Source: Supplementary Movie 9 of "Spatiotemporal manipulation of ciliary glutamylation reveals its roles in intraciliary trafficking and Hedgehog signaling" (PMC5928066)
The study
The authors target the catalytic domain of the deglutamylase CCP5, which removes glutamates from tubulin, to the microtubule core (axoneme) of primary cilia in cultured mouse NIH3T3 fibroblasts, and test what axonemal glutamylation does in the cilium.

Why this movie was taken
It is a photobleaching (FRAP) test of Gli3, a Hedgehog pathway protein, in cilia. Left, a cilium with active CCP5CD-mCherry-MAP4m; right, the catalytically inactive control CCP5CDDM-mCherry-MAP4m. MAP4m anchors the fusion to the axoneme. Top row, GFP-Gli3 alone (grey); bottom row, merge of GFP-Gli3 (green) and the mCherry fusion (red). The text says these experiments used SAG, a Smoothened agonist that activates Hedgehog signalling; dose and duration for this movie are not given. By the Methods, two images were taken before the cilium region was bleached, then recovery was followed for 20 min on a confocal microscope. No clock is printed; the frame interval and scale bar length are not given.

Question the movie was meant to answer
How does ciliary GFP-Gli3 signal change over time after bleaching, and does this differ between active and inactive enzyme?

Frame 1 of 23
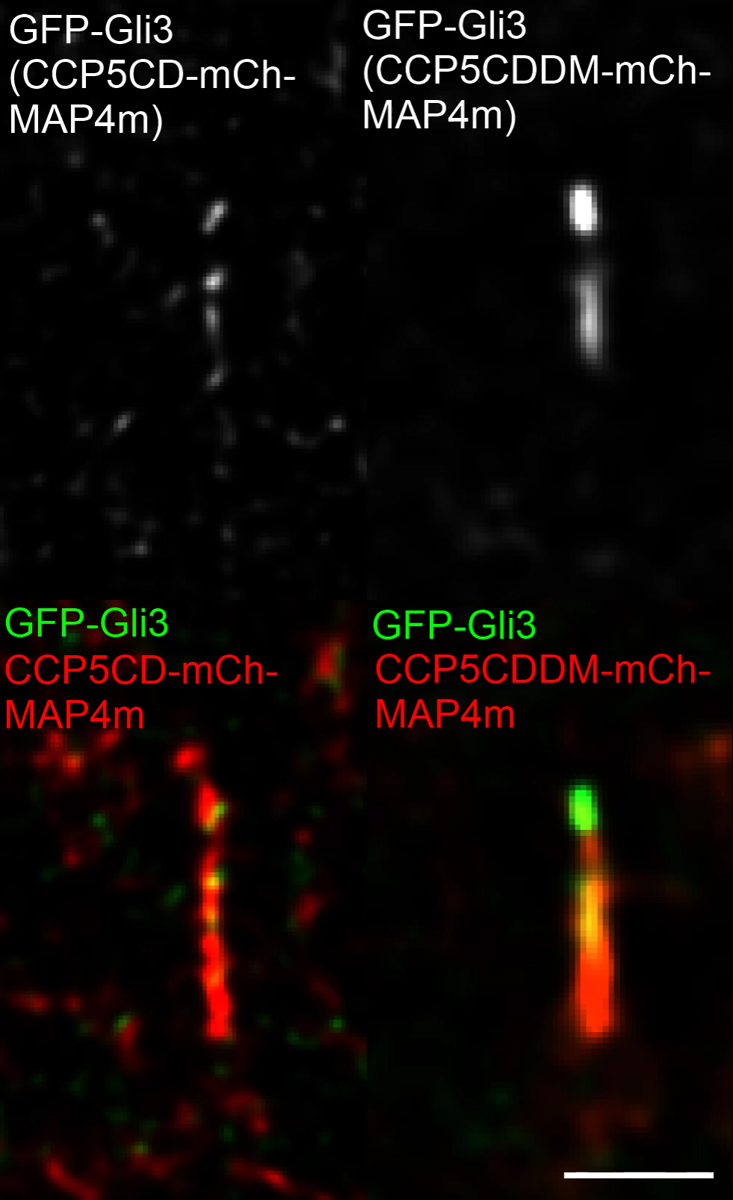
Each cilium is a thin, membrane-covered antenna built on a microtubule axoneme, whose tubulin normally carries side chains of glutamates. Motors running on those microtubules move cargo in and out. In other work on Hedgehog signalling, active Smoothened makes Gli3, together with its inhibitor Sufu, build up at the ciliary tip (PMC12570150), where Gli proteins are thought to be processed toward activators before returning to the cell body. Ciliary Gli3 is therefore a balance of entry and exit, and bleaching GFP-Gli3 asks how fast unbleached protein replaces it, and whether axonemal deglutamylation by CCP5CD changes that supply.

This frame should be one of the two pre-bleach images. In the inactive-enzyme cilium, GFP-Gli3 forms a dense pool at one end, presumably the tip, lying beyond most of the mCherry-MAP4m signal and bright enough to saturate the display, with a second, weaker pool along the shaft; the opposite end, probably the base, is rich in the fusion but poor in Gli3. In the active-enzyme cilium, the fusion decorates the axoneme along its length, and Gli3 forms a small but genuine ciliary pool: about four puncta strung along the axoneme, strongest in its distal half and together about ten times the signal beside it, with no dominant tip pool. That fits impaired Gli3 delivery or retention, and in RPE cells whose axonemes were made hypoglutamylated another way, GLI3 also failed to reach the tip under SAG (PMC6098020). One cell per condition, with possibly different expression or display scaling, cannot establish it here.

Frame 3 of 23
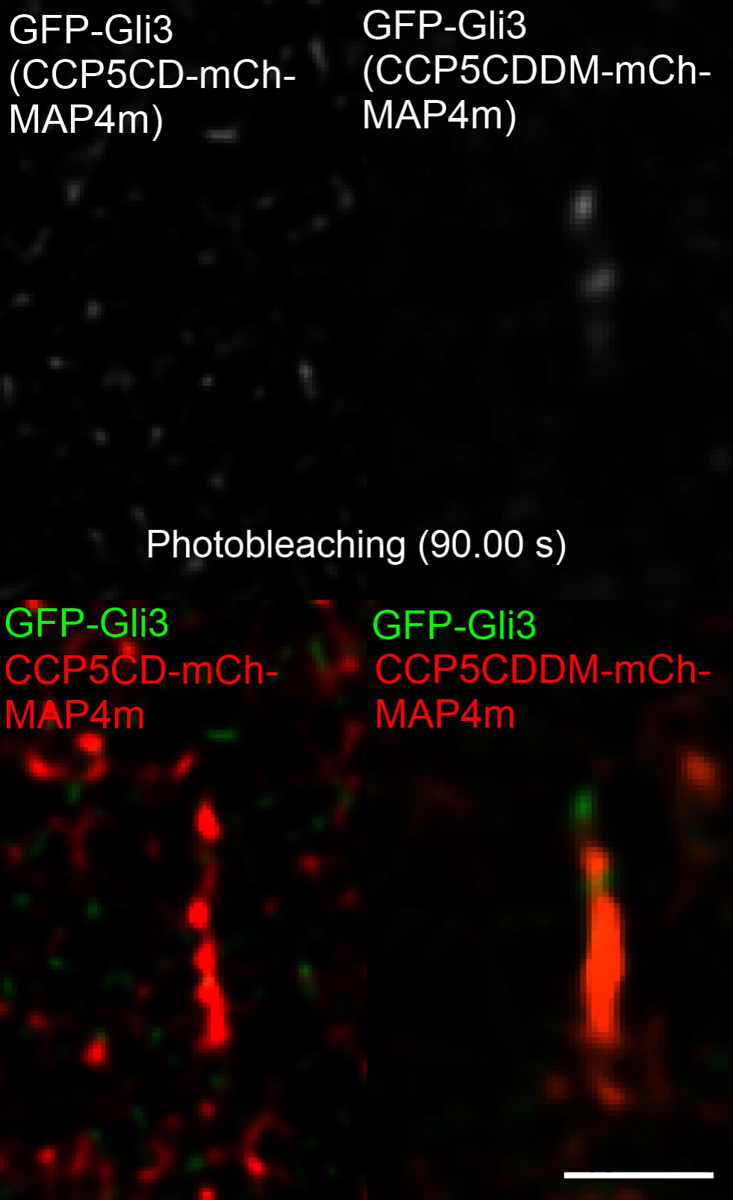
The bleach has destroyed the fluorescence of GFP-Gli3 already in each cilium, but probably left the protein in place. Gains from here should therefore report unbleached Gli3 arriving, mainly from the cell body. Before the bleach, the inactive-enzyme cilium held its tip and shaft pools through both images; now each is down to roughly a fifth of its displayed signal, with a weak spot at the tip and another lower down. These residues match the original pools, so they are probably incompletely bleached Gli3, though some early replacement cannot be excluded. Because the tip pool saturated the display beforehand, its true remaining fraction is lower still. The printed 90 s does not say whether it is bleach duration or elapsed time.

The active-enzyme cilium has no GFP-Gli3 distinguishable from background. Its puncta lay along the axoneme in both pre-bleach images and then vanished, as a small bleached ciliary pool should. Both mCherry fusions still mark the axonemes, so the cilia persist. Because starting pools and residues differ, recovery must be judged against each cilium's own baseline.

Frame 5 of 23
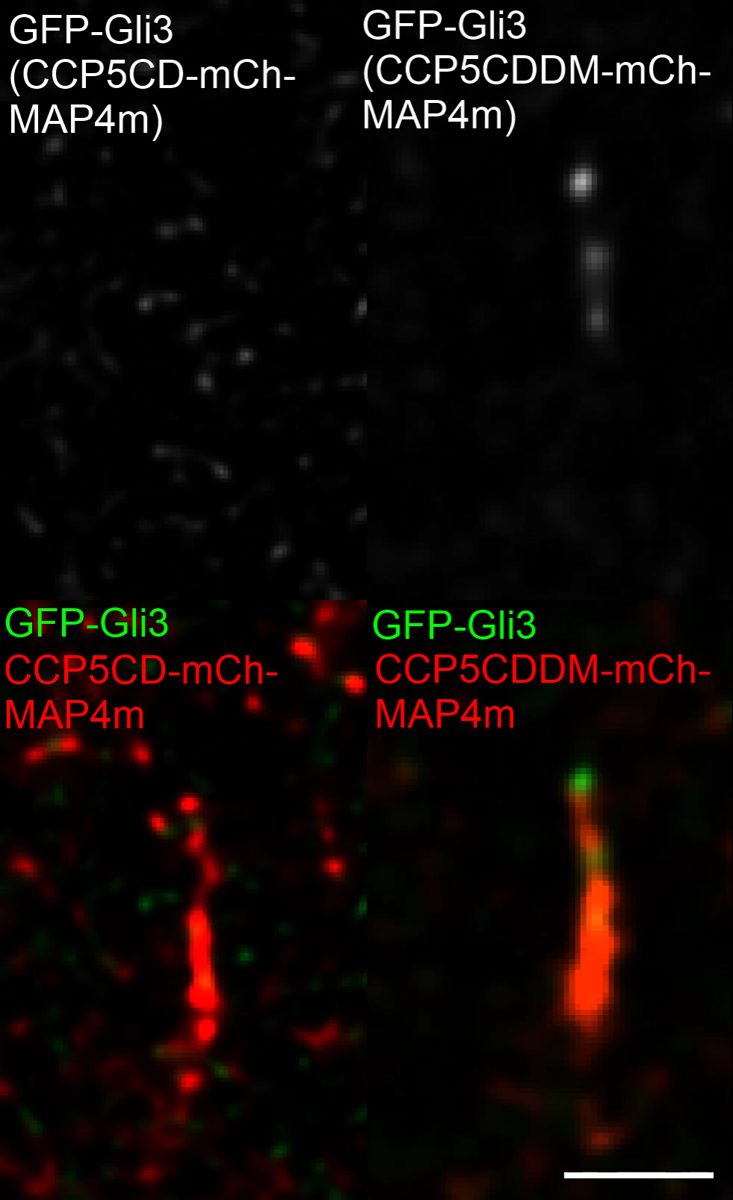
In the inactive-enzyme cilium, Gli3 begins to return, on the shaft first and then at the tip, where SAG signalling would be expected to concentrate it. While the bleach label was still shown, the shaft signal nearly doubled as faint spots spread along it and the tip stayed dim; once the label disappeared, the tip pool also brightened and became compact, again capping the fusion-marked axoneme above two comparable shaft spots. Total ciliary signal has about doubled since the bleach image, from roughly a fifth to a third of the displayed starting level. Residual Gli3 moving between pools could not raise both, so unbleached protein probably entered from the cell body. Shaft before tip would suit entry at the base and travel outward, but three images cannot prove that order, and the cilium shifts and bends between them, so focus could explain part of a gain this small.

In the active-enzyme cilium, a few faint puncta overlie the axoneme, but they are no brighter than the background specks and do not persist, so no recovery can be claimed. Its fusion still marks the axoneme. The 90 s label stayed unchanged before vanishing, so it is not a running clock and probably gives the bleach duration.

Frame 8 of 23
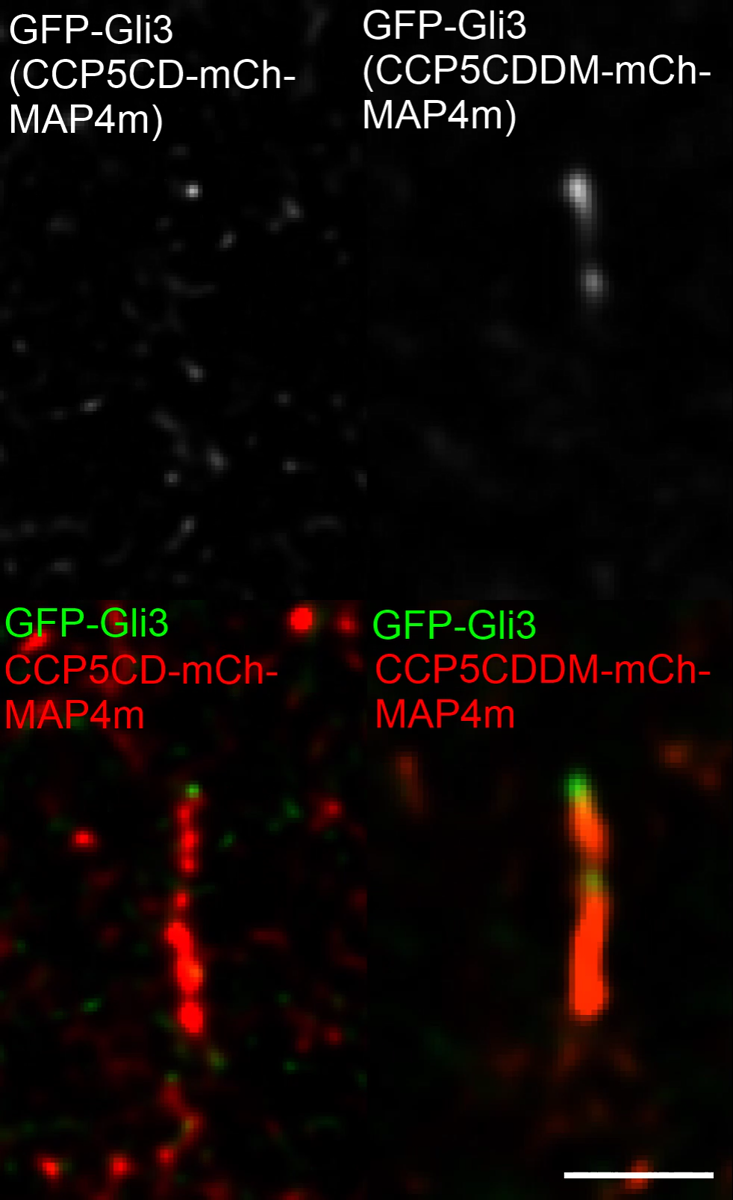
In the inactive-enzyme cilium, Gli3 remains concentrated at the tip but has not climbed steadily. The tip pool stayed compact, dimmed as a shaft spot brightened beneath it, then became bright again and spread a little way down the shaft, leaving one spot lower down. Gli3 may be exchanging between tip and shaft, with some unbleached protein entering, but bending or focus changes could produce the same flicker. If 20 min of recovery spans these frames, they are roughly a minute apart. Intraflagellar transport typically crosses a cilium in seconds, so the shaft spots cannot be followed as single moving cargoes.

In the active-enzyme cilium, a small GFP-Gli3 punctum now sits at the distal end of the fusion-marked axoneme, faint at first and then brighter than nearby specks. This is the first candidate for Gli3 arriving there, and would suggest that delivery is not abolished. Until it persists, a chance background speck remains possible.

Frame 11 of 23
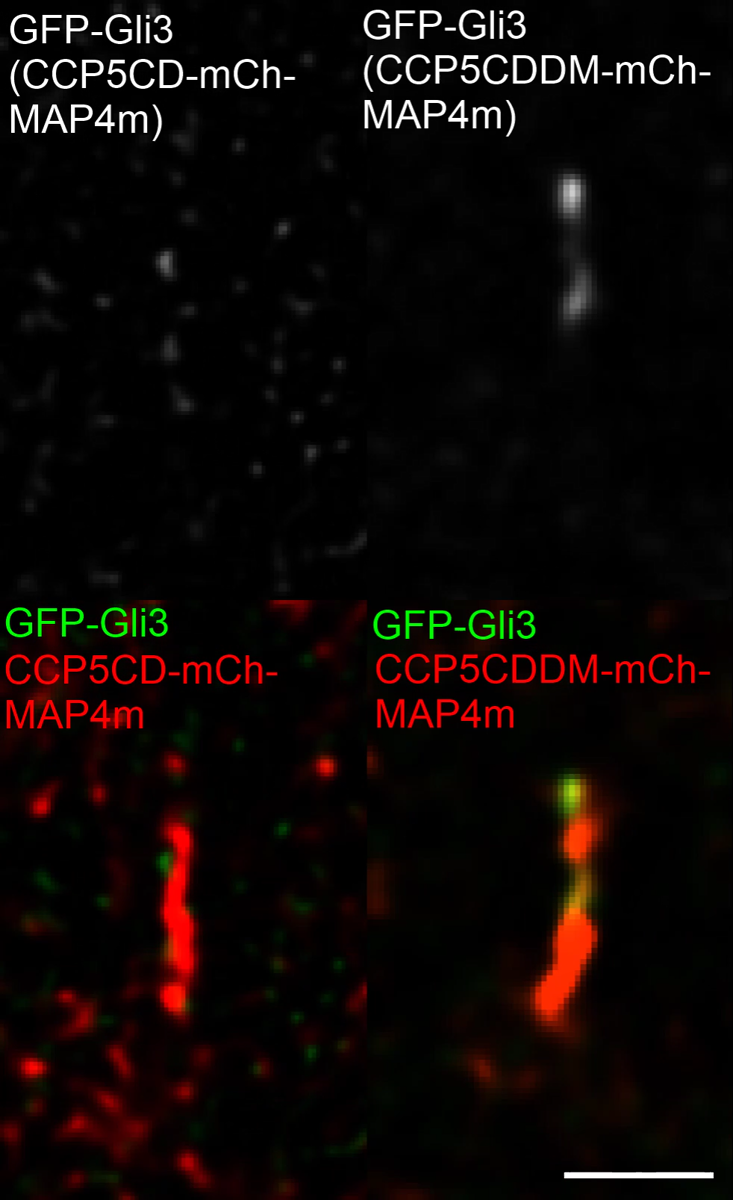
In the inactive-enzyme cilium, Gli3 now occupies both of its pre-bleach sites, the tip and the mid-to-distal shaft, and its total is the highest since the bleach, about half the displayed starting level. The tip pool brightened sharply and then eased, while the shaft spot faded into a faint trail and re-formed as a brighter, elongated pool. The opposing changes could be exchange along the shaft, but both pools end well above their residues, so fresh Gli3 has probably entered and is being held at the tip, as expected under SAG. Half is an upper limit, because the original tip pool saturated the display. Fusion signal now overlaps the tip and thins beside the shaft pool; bending or focus is likelier than axoneme remodelling.

In the active-enzyme cilium, the distal Gli3 punctum gave way to a faint streak at the same end and a punctum at the base. Then a bright punctum lay on the distal shaft with another on the lower shaft, and in the latest image fainter signal remains beside the distal shaft. Over these last two images the axoneme carries roughly a third of its own pre-bleach Gli3 signal, clearly more than the strips beside it, so some unbleached Gli3 is probably entering despite CCP5CD activity. The puncta cannot be linked into a journey, and no tip pool has formed.

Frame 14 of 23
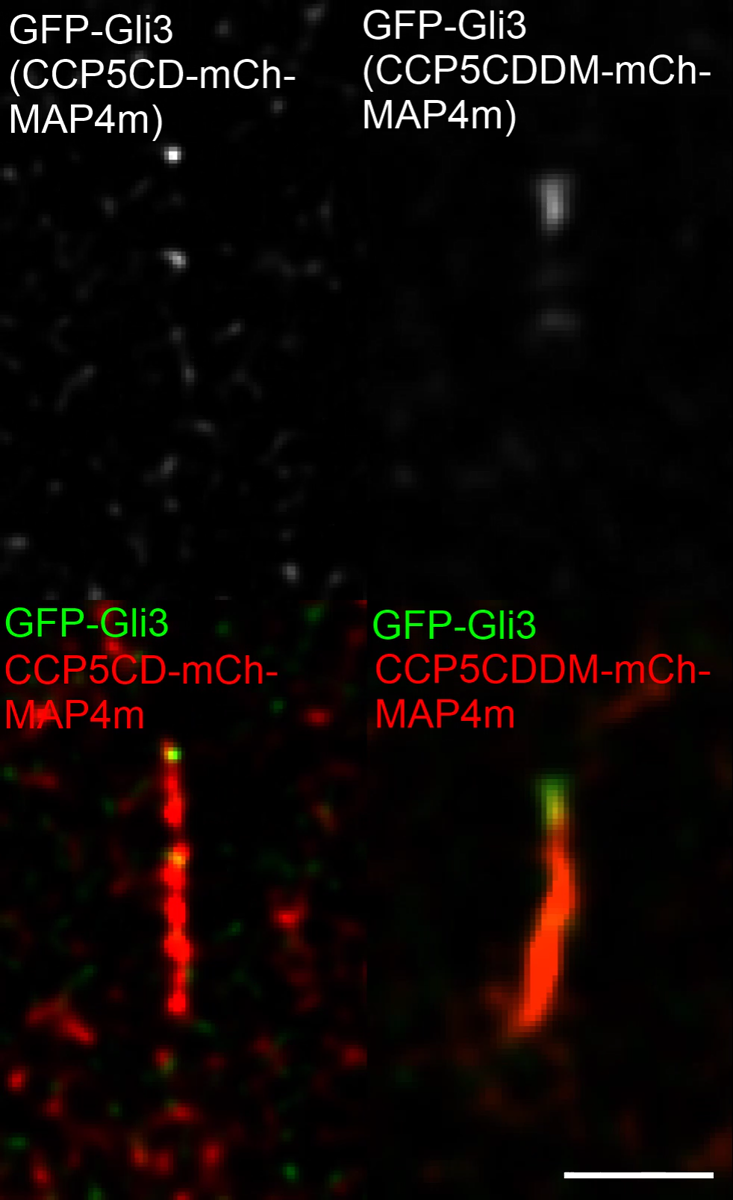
In the active-enzyme cilium, Gli3 returns along the axoneme and gives its brightest post-bleach puncta. A faint strand first followed the axoneme; two puncta then stood out on its distal part, and in the next image both were brighter, one at the tip and one lower on the shaft, locally as bright as the puncta before the bleach. Summed along the axoneme, signal stays near a third to two-fifths of this cilium's own starting level through all three images, while the strips beside it stay at background. This supports some unbleached Gli3 reaching the distal cilium despite CCP5CD activity. The distal fusion signal also became continuous, so better focus may contribute.

In the inactive-enzyme cilium, Gli3 stays at the tip at about half its displayed starting level, while the shaft pool fades over successive images to a faint remnant. The tip does not brighten to match, so simple transfer outward is not shown; exit, focus or imaging bleaching could contribute. The fusion fills that shaft region, so the axoneme there remains intact.

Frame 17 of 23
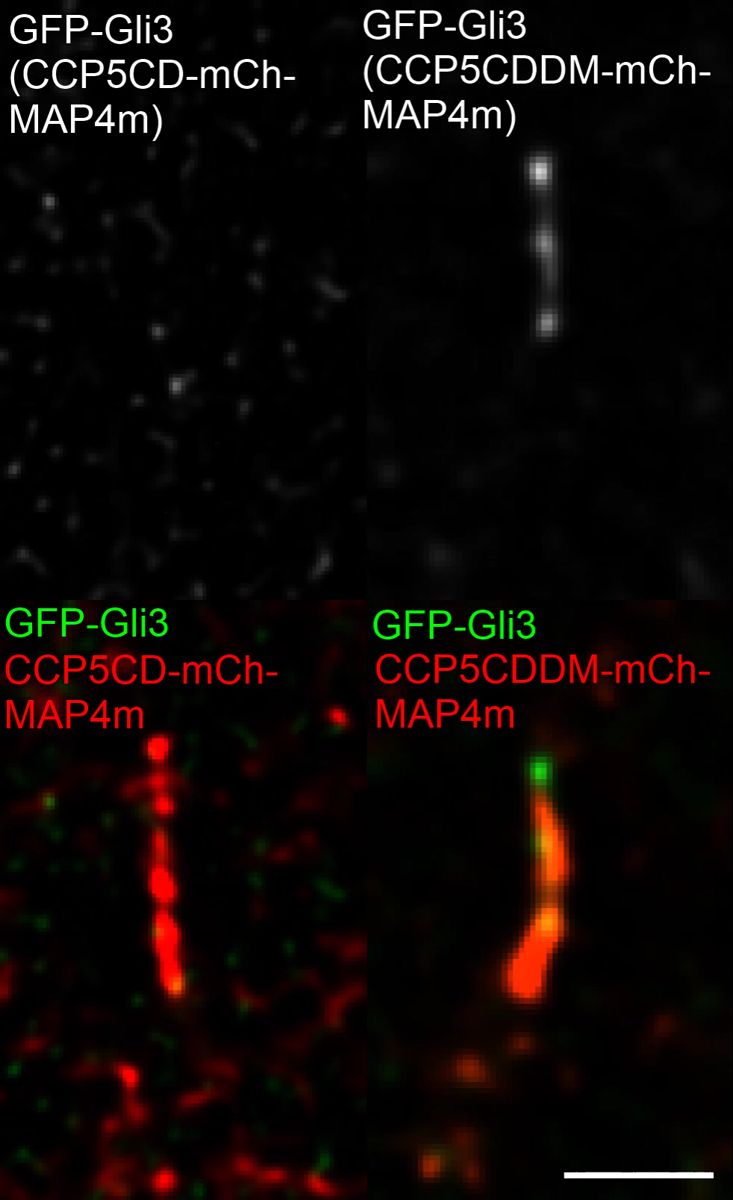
In the inactive-enzyme cilium, Gli3 spreads back along the distal half of the shaft and total ciliary signal reaches its post-bleach peak, a little over half the displayed starting level. The tip first brightened to its fullest above a faint trail. That trail then strengthened into a continuous strand, and now resolves into three linked puncta: one capping the tip, one on the distal shaft and one near mid-cilium. The tip lost about a third of its signal meanwhile, so some Gli3 may have moved inward, but the shaft gained more than twice what the tip lost. Fresh Gli3 from the cell body therefore probably contributes, though the cilium bent and better focus could add to the gain. The earlier shaft fading was reversible, which argues against imaging bleaching as its main cause.

In the active-enzyme cilium, Gli3 stays on the axoneme but changes place. The bright tip punctum gave way to a chain of smaller puncta along the distal half, then to one bright punctum near mid-axoneme, then to one near the base with little left distally. This sequence resembles inward travel, but images probably about a minute apart cannot link them. Summed signal held close to half of this cilium's own baseline before easing to about a third, so what is missing is a lasting tip pool rather than all Gli3. The fusion still marks the axoneme, so this is not explained by loss of the cilium.

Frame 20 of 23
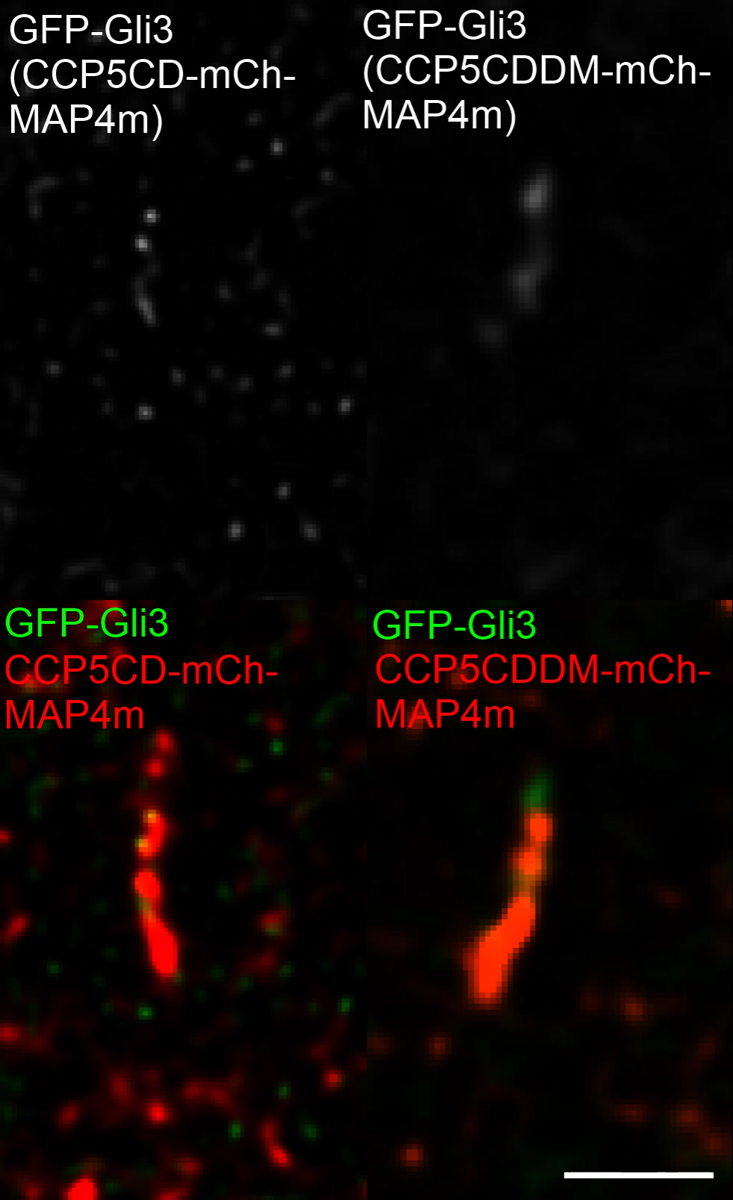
In the inactive-enzyme cilium, most of the regained Gli3 signal is lost over these three images: total falls from about half of the displayed starting level to about a fifth, close to the level just after the bleach. The tip first stayed bright while the shaft puncta faded to a trail. The tip then lost about half its signal as a lower shaft spot became brighter and more compact, but the shaft as a whole did not gain, so transfer from the tip does not account for the loss. Now both pools are dim, with a faint spot farther down. The tip dimmed while still compact and only afterwards looked blurred as the cilium leaned, so focus is unlikely to be the whole cause; net exit of Gli3 or bleaching by repeated imaging could each contribute. The return of Gli3 here was a partial rise followed by a fall.

In the active-enzyme cilium, Gli3 lingered at the base, where the earlier punctum became an elongated patch and then a weak spot beside the base. This makes my inward-travel reading less compelling, since Gli3 could equally be gathering there before entry. Two puncta and a short streak now line up on the shaft, better aligned with the axoneme than scattered specks would be, and ciliary signal is about half of this cilium's own baseline. Some Gli3 probably does enter, but it has formed no lasting tip pool.

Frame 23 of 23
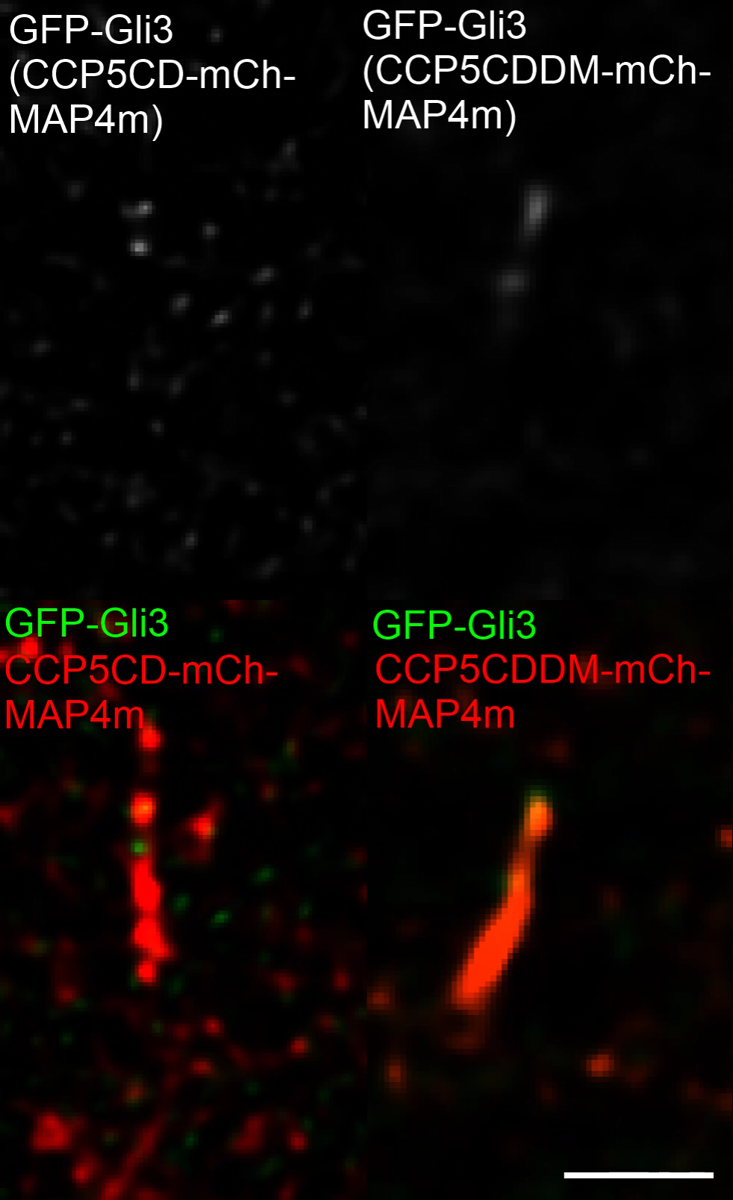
In the inactive-enzyme cilium, Gli3 concentrates again at the tip for two images, but the cilium as a whole stays depleted. The blurred tip pool became compact, then brighter, before fading and stretching down the distal shaft, while the lower shaft pool shrank to a weak spot. The shaft did not dim to match the tip's gain, so the flicker could be a little entry or a leaning tip passing through focus. Even the brightest of these images holds only about a quarter of the displayed starting signal, and the last is back near the level just after the bleach. The net loss seen earlier therefore stands, whether by exit, imaging bleaching or focus.

In the active-enzyme cilium, Gli3 now persists at one place. The lower of the earlier aligned puncta dimmed, brightened and remained at nearly the same site a little beyond mid-axoneme, joined in the last image by a second punctum farther out. Signal along the axoneme stays at about a third or more of this cilium's own baseline, so a small amount of Gli3 has returned, yet the fusion-marked tip beyond stays without a pool. Weaker motor-driven delivery along deglutamylated microtubules could explain the missing tip pool, as could poor retention or low expression. Given one cilium each and unequal starting pools, the movie shows a difference in Gli3 abundance and placement more convincingly than a difference in recovery rate.

